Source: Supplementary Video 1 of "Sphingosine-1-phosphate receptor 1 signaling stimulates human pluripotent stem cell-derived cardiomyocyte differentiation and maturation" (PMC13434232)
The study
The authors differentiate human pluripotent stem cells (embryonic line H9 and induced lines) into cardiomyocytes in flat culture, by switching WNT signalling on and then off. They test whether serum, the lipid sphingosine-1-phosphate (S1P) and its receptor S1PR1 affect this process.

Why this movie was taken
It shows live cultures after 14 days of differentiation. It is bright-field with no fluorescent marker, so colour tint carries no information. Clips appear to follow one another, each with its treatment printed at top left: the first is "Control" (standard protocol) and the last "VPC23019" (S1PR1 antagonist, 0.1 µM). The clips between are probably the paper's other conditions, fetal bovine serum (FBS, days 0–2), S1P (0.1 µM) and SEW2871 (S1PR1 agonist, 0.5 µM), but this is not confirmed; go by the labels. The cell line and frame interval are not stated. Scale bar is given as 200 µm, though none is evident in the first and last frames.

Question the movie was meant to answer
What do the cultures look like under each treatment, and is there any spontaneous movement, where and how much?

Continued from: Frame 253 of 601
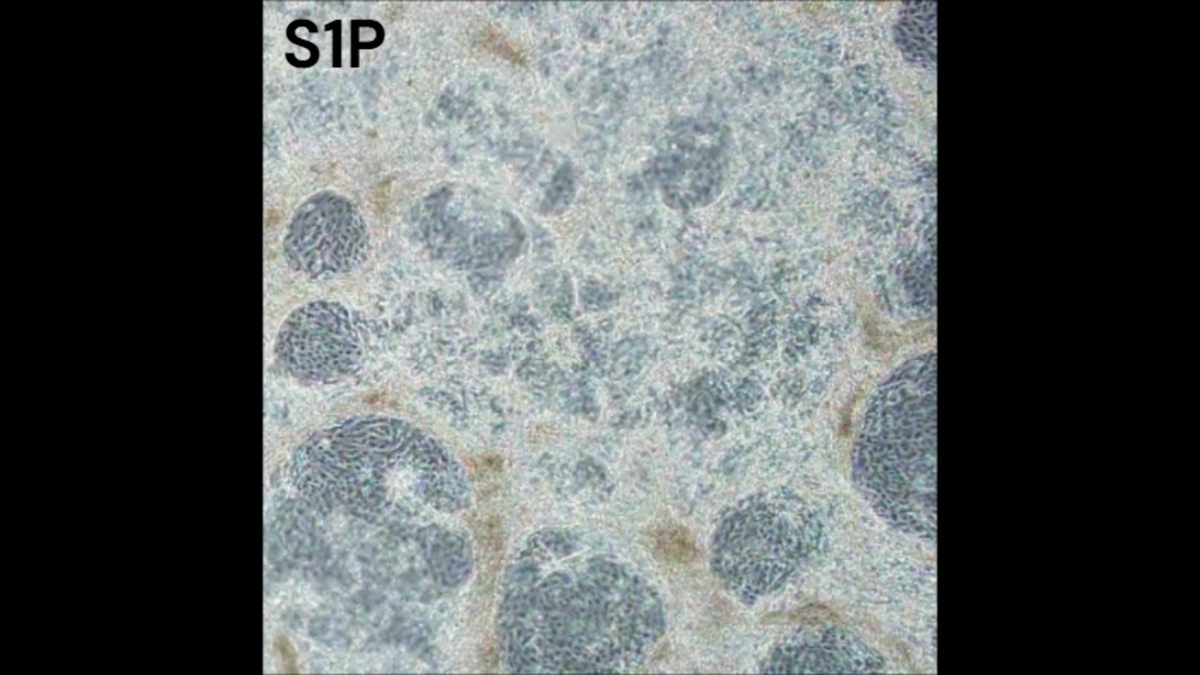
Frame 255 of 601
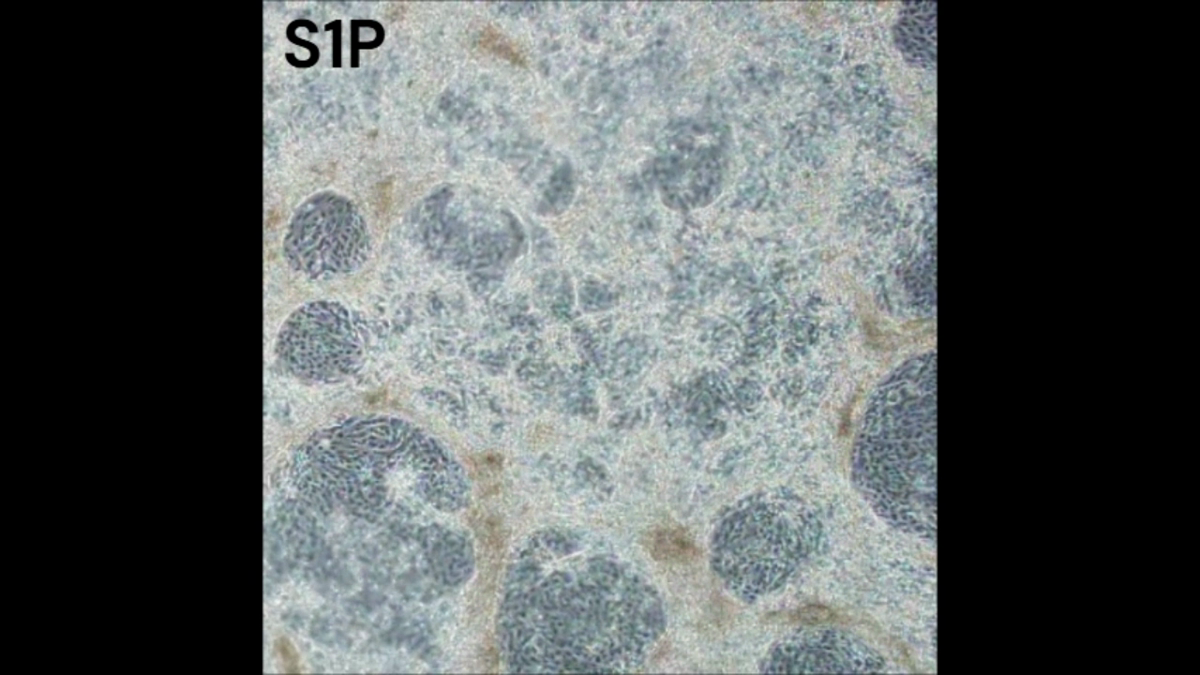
The contraction in the S1P-treated sheet is moving inward, away from the border patches. The small round patch keeps its drawn-in rim, and the pigment-like spots above it have stopped advancing along that pull. The larger neighbour's inner rim and the small dark patch beside it are still being pulled toward the border, the dark patch most of all. The tissue that shortened first is therefore at or just past its peak, while tissue deeper in the sheet is still being drawn in.

Only two frames have passed, so the steps are small, and part of the change is the image sharpening. Even so, the order supports the reading that excitation is spreading from the border tissue into the sheet through coupled cardiomyocytes. How long the muscle stays active cannot be judged over so short an interval, and a return followed by a repeat is still needed to show beating.

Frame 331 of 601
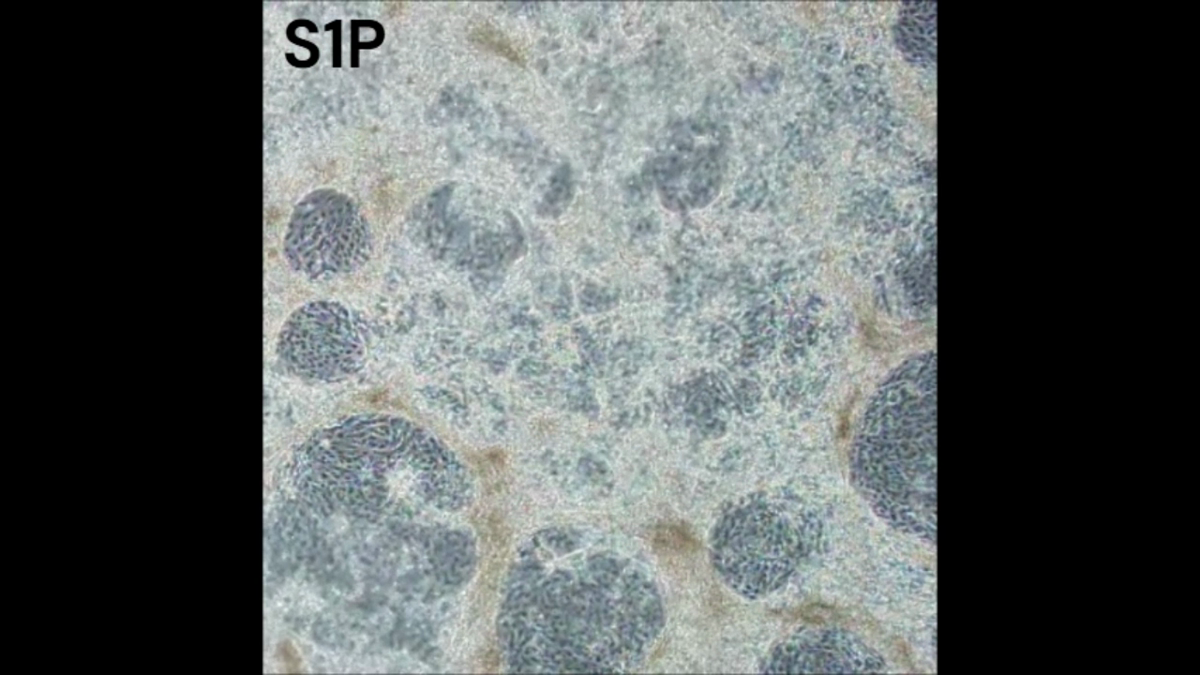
The S1P-treated sheet beats repeatedly, and its contraction wave appears to circle through the upper sheet. The tissue between the border patches shortens first, then the sheet below the small dark patch, then the tissue beyond it around the round patch with the stalk, then the tissue above, and the border side again. The sequence runs twice and is entering a third turn by the current frame, at about 35 frames per turn. The small dark patch lies near the middle and is carried round in a small loop each time, pulled toward whichever side is shortening, while the largest patches barely move.

This may be re-entry: an excitation that keeps meeting recovered muscle and so re-excites its own path. In other work, iPSC-cardiomyocyte layers grown as closed loops sustain circulating waves of this kind [PMC10850789]. It is a tentative reading, because tissue near the adjoining border also shortens early in each turn. Successive waves entering there and bending around the dark patch could look similar.

The reversals leave little doubt that muscle is contracting and relaxing. Beating under S1P does not by itself implicate S1PR1.

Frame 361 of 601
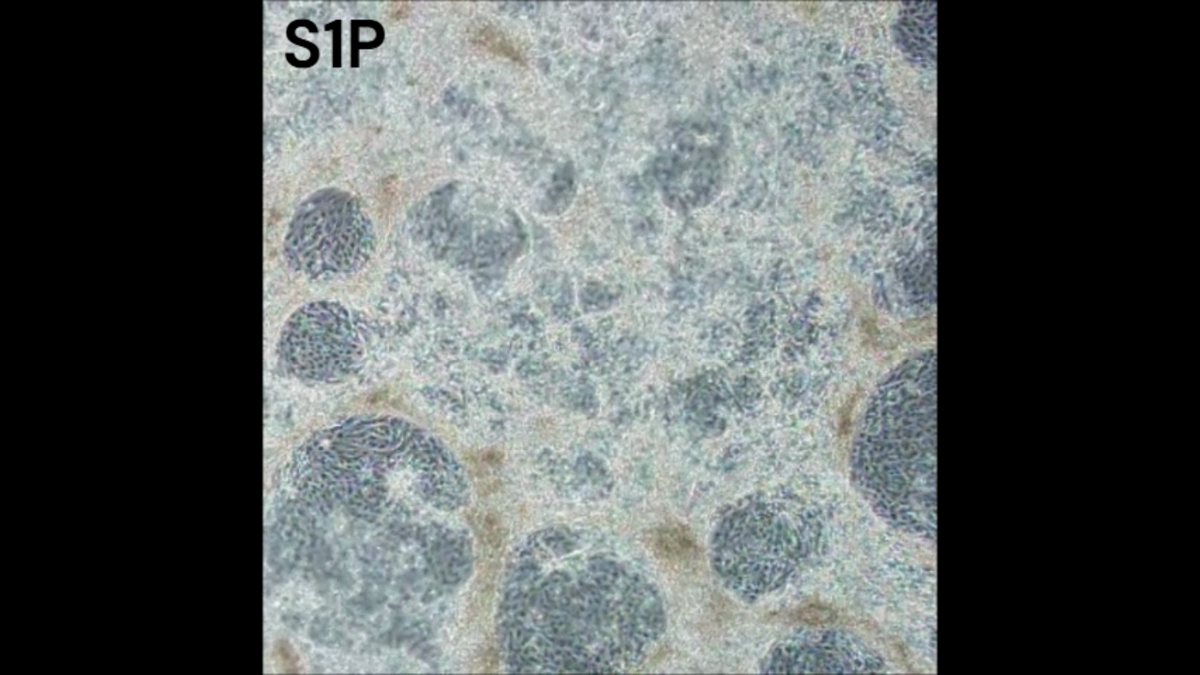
The S1P-treated sheet goes through a third turn of the same wave. As the interval opens, the tissue below the small dark patch is at its shortest. The contraction then reaches the tissue beyond it, where the round patch with the stalk is pulled first toward the far border and then toward the upper one before coming back. The tissue above the dark patch follows, and by the current frame the pull is returning to the border side. There the small border patch and the pigment-like spots are being stretched toward their neighbours. The largest patches barely move throughout.

The order and the spacing of about 35 frames match the earlier turns, so the different sides move at different moments because the excitation reaches them in sequence. The small border patch's widening is then probably passive stretch by active tissue elsewhere, and its narrowing goes with local shortening.

The continuous sequence keeps circulation around the small dark patch as the leading idea, with repeated waves from the border as the alternative. Contraction reports the wave only indirectly, so a voltage or calcium map would be needed to choose.

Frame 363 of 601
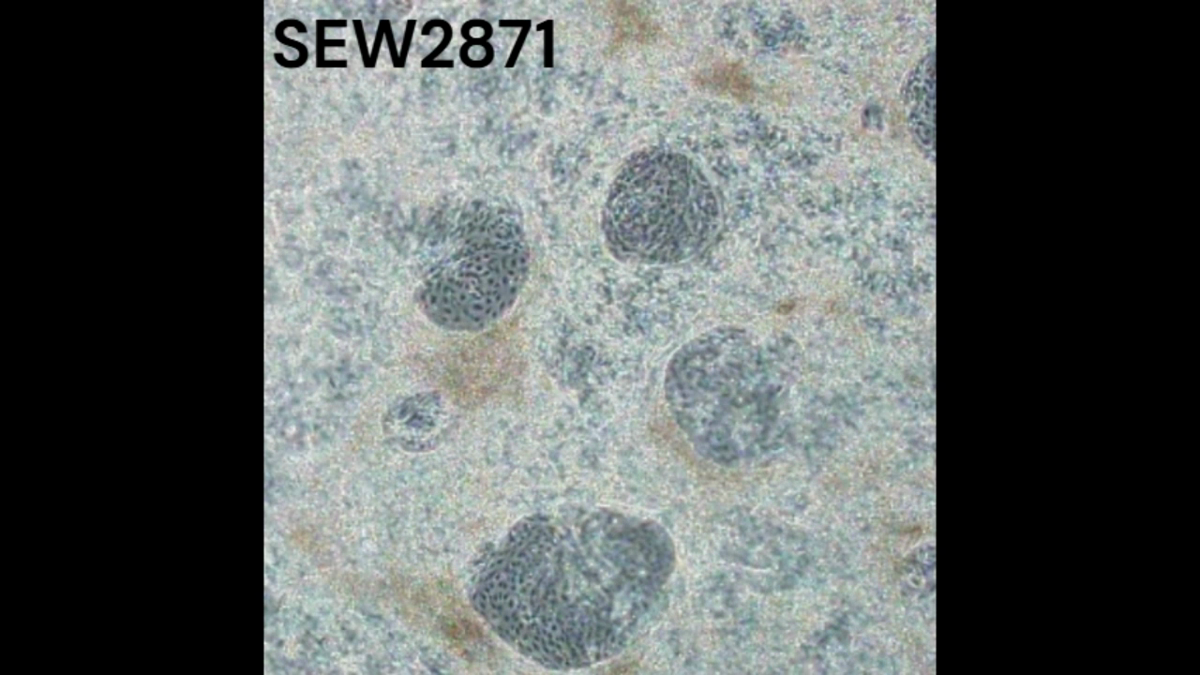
The movie cuts to a different culture, labelled SEW2871, so the S1P-treated sheet's last movement is left unfinished and the new layout is not a change over time. SEW2871 is a selective S1PR1 agonist, which makes this a narrower test than S1P: it should engage mainly Gi signalling without directly activating S1PR2 or S1PR3. If it was given only early, any effect would be through which cells formed rather than through acute control of beating.

These cells have also built a thick, grainy layer around rounded patches, here fewer and farther apart than in the S1P field. In two patches, evenly spaced dark spots, probably nuclei or small cell bodies, stand out individually, while the surrounding tissue is too dense to resolve. That favours windows onto a thinner layer over raised domes, without settling it. The resemblance to the S1P and serum cultures is compatible with a shared S1PR1 route, but one field cannot establish it, and one frame cannot show beating.

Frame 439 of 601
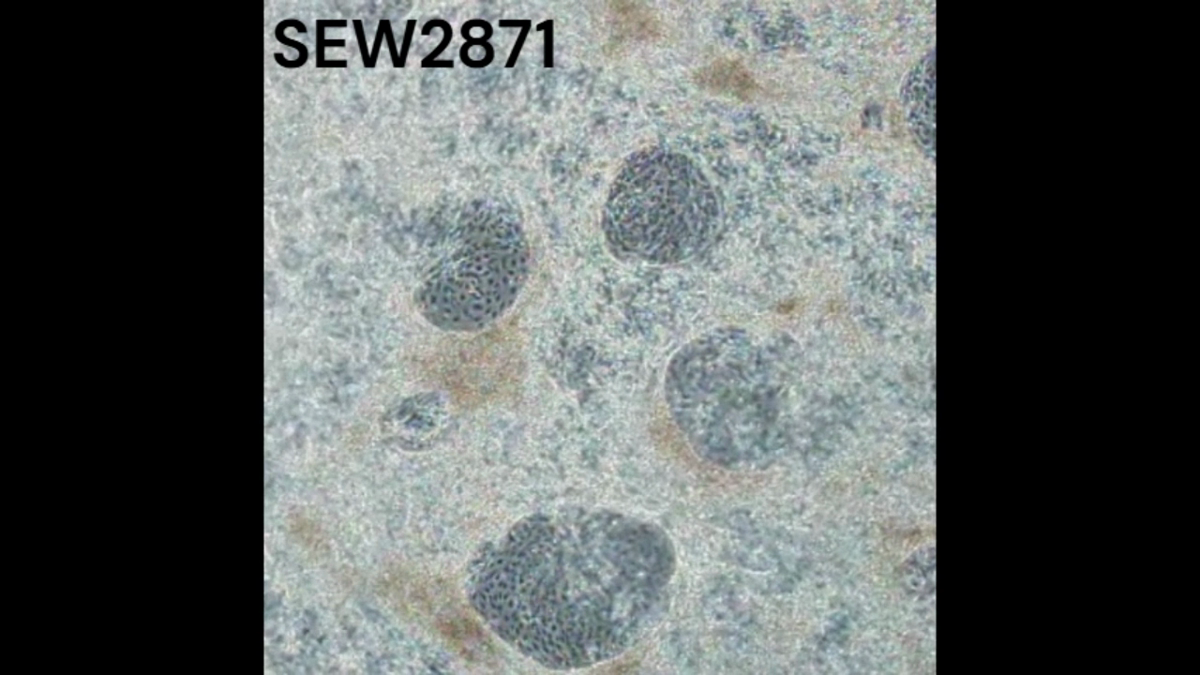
The SEW2871-treated sheet beats strongly, with contraction waves that cross nearly the whole field. The first frames catch the tail of an earlier contraction near the small border patch and the largest patch. After that, two full waves follow the same route. Tissue at the border beside the small ringed patch shortens first, then the thick tissue between the patches, then the tissue at the opposite border, about 20 to 25 frames later. Each region recoils after the wave has passed, and a third wave is starting beside the ringed patch by the current frame, so the spacing is about 33 frames.

The thick tissue moves at least as far as it did under serum or S1P, while the two upper round patches hardly shift. They therefore look like anchored or non-muscle areas with muscle pulling around them, and their stillness rules out a stage jolt. The fixed route suggests a pacemaker at or beyond one border and good coupling across the sheet.

The loss of texture midway is compression. Strong beating here is compatible with an S1PR1 effect, but the control also twitched, so one field does not demonstrate it.

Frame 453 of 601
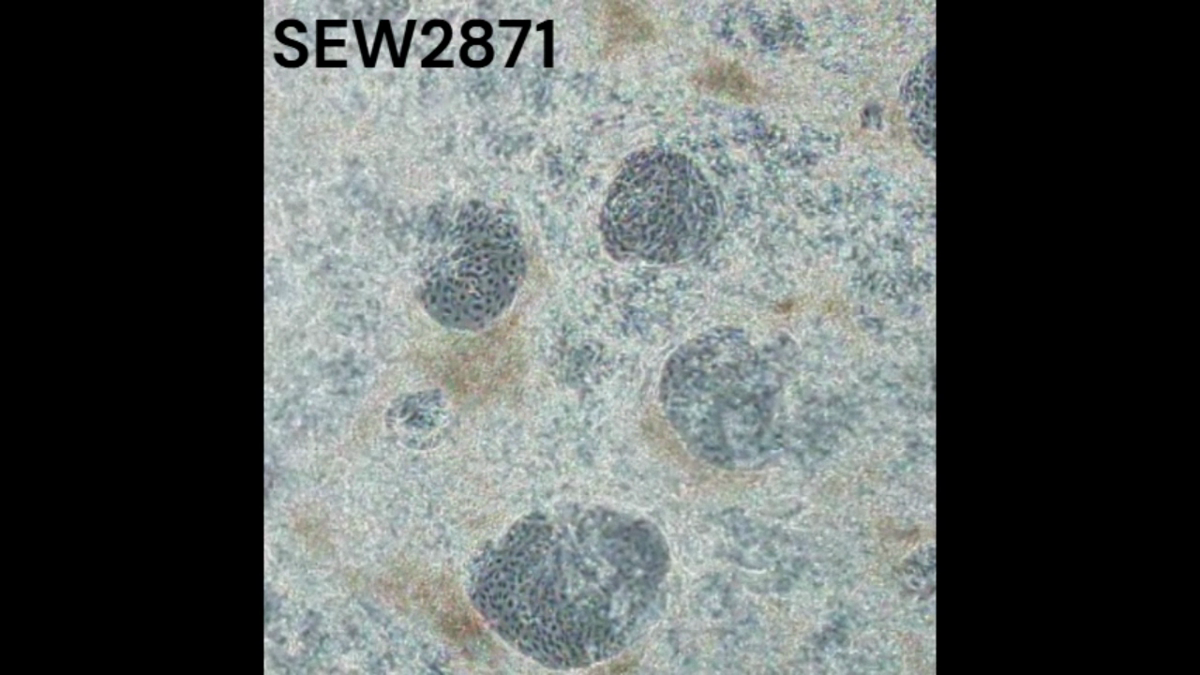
The third contraction wave enters the SEW2871-treated sheet and reaches its middle. The border tissue beside the small ringed patch shortens early in the interval. The thick tissue between the patches then closes up, pulling in the rims of the largest patch and of the round patch above it from one side, and the ringed patch, more slightly, from the other. The upper dotted patch hardly changes and its cells keep their arrangement. Structures approaching from opposite sides cannot result from a stage jolt; they fit cardiomyocytes shortening in the tissue between them and dragging the softer rims along.

This is the route taken by the two earlier waves, at much the same spacing, so the muscle probably extends across the field and is recruited in sequence as excitation passes from cell to cell. The gradual course at each rim also reflects matrix and passive neighbours that stretch slowly.

The tissue toward the opposite border has not yet shortened by the current frame, and the middle has not relaxed, so this beat is incomplete.

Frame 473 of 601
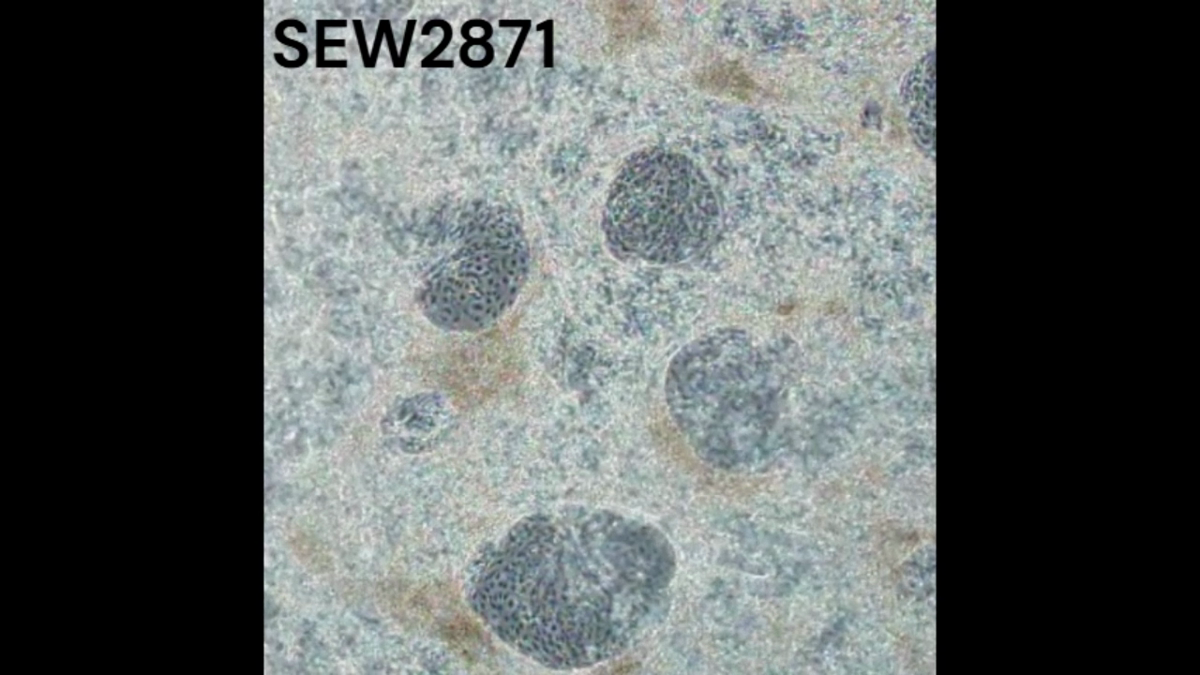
The contraction wave leaves the middle of the SEW2871-treated sheet and reaches its far border, so relaxation and contraction are seen side by side. Early on, the tissue between the patches is still closing up. The tissue by the far border then shortens while the middle lengthens again. The largest patch widens on both sides, its facing rim swings out toward that border, and the near rim of the round patch above follows. The dark spot in the thick tissue above that round patch is first pulled toward the middle and then swings back toward the border. Most of this is over a little past the middle of the interval.

Two forces probably act on the rims together: recoil of stretched matrix as cross-bridges detach in the middle, and active shortening of cardiomyocytes by the border. The round patch narrows slightly while the largest one widens, because its near rim moves out farther than its far one. Neighbouring regions therefore move in opposite ways because the wave reaches them at different times, without needing separate pacemakers.

The upper round patches stay almost in place, so the stage did not shift. Nothing in the movement implicates S1PR1.

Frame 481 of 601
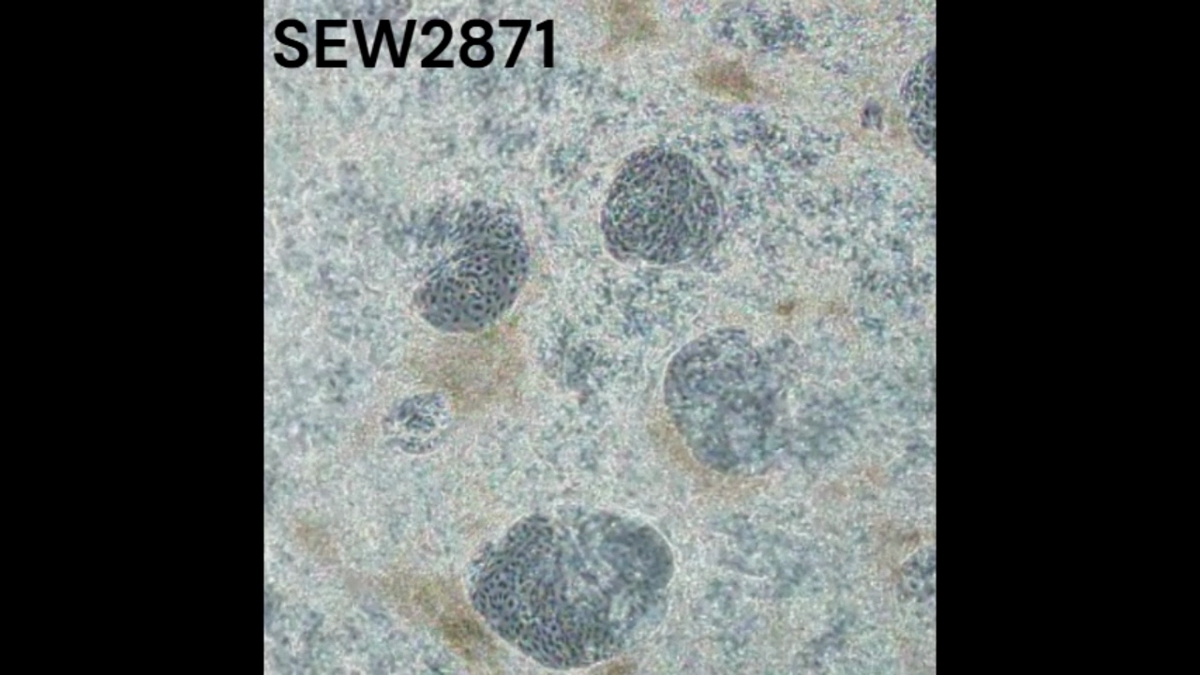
A fourth contraction wave is starting at the ringed-patch border of the SEW2871-treated sheet, while the tissue by the opposite border is still recoiling from the third. The tissue beside the ringed patch closes up in the last frames of the interval and the ringed patch is pulled toward that activity. On the other side, the rim of the largest patch that swung outward drifts back in, so the patch narrows again. The dark spot in the thick tissue hardly moves over this stretch, so the stage is steady.

The narrowing is therefore more likely passive return than a new pull on that rim, since the tissue around it is lengthening. The new wave begins where the previous ones began and after a similar pause, which supports one pacemaker at or beyond that border over independent muscle groups tugging at each other.

The middle of the sheet has not yet joined, so this beat is only at its beginning.

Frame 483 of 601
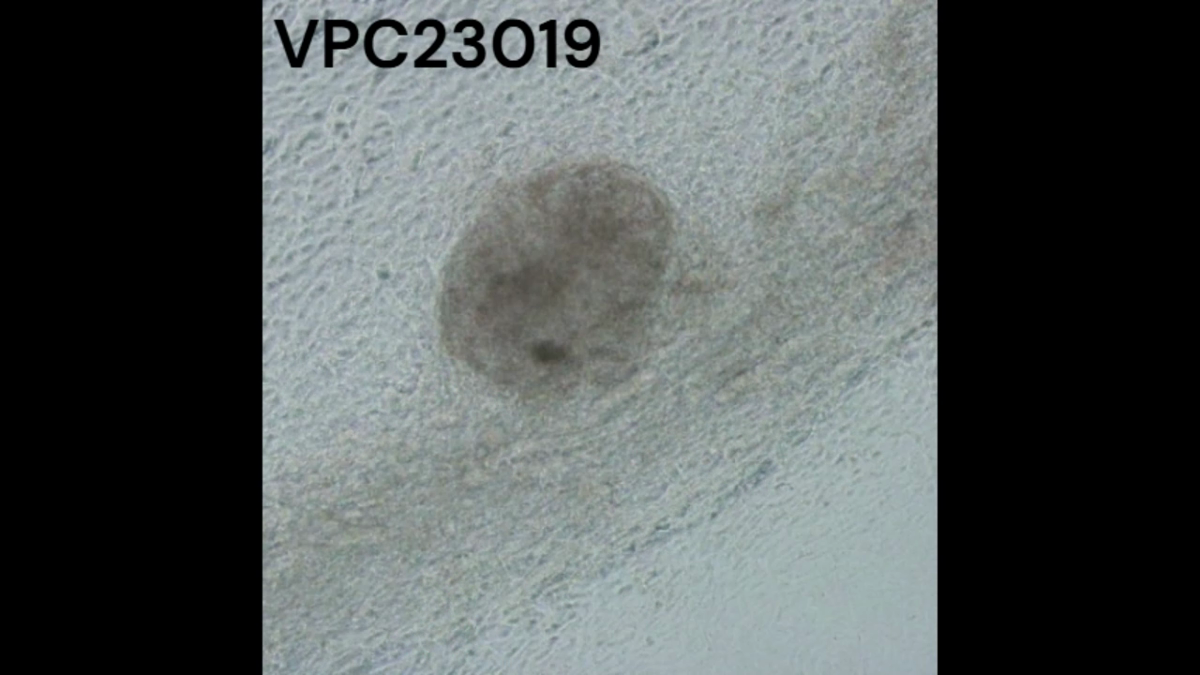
The movie cuts to the last culture, labelled VPC23019, so the SEW2871-treated sheet's last contraction is left unfinished and the new layout is not a change over time. VPC23019 blocks S1PR1 and, in other work, also S1PR3. Any effect without added S1P would mean the cells depend on S1P they make themselves or receive in the medium.

These cells have not built the thick sheet with round windows seen under serum, S1P and SEW2871. One dense, rounded mass sits on a thinner layer, where small cells are individually resolved on one side. A band of aligned strands runs past it, and beyond that the layer becomes very thin or nearly bare. The mass is probably a compact aggregate, since it blocks light across its width; the dark spot inside could be dead or pigmented cells. The strands may be cells and matrix aligned by tension.

This is compatible with S1PR1 supporting thick tissue, but one field may be unrepresentative, and one frame cannot show whether the mass or band beats.

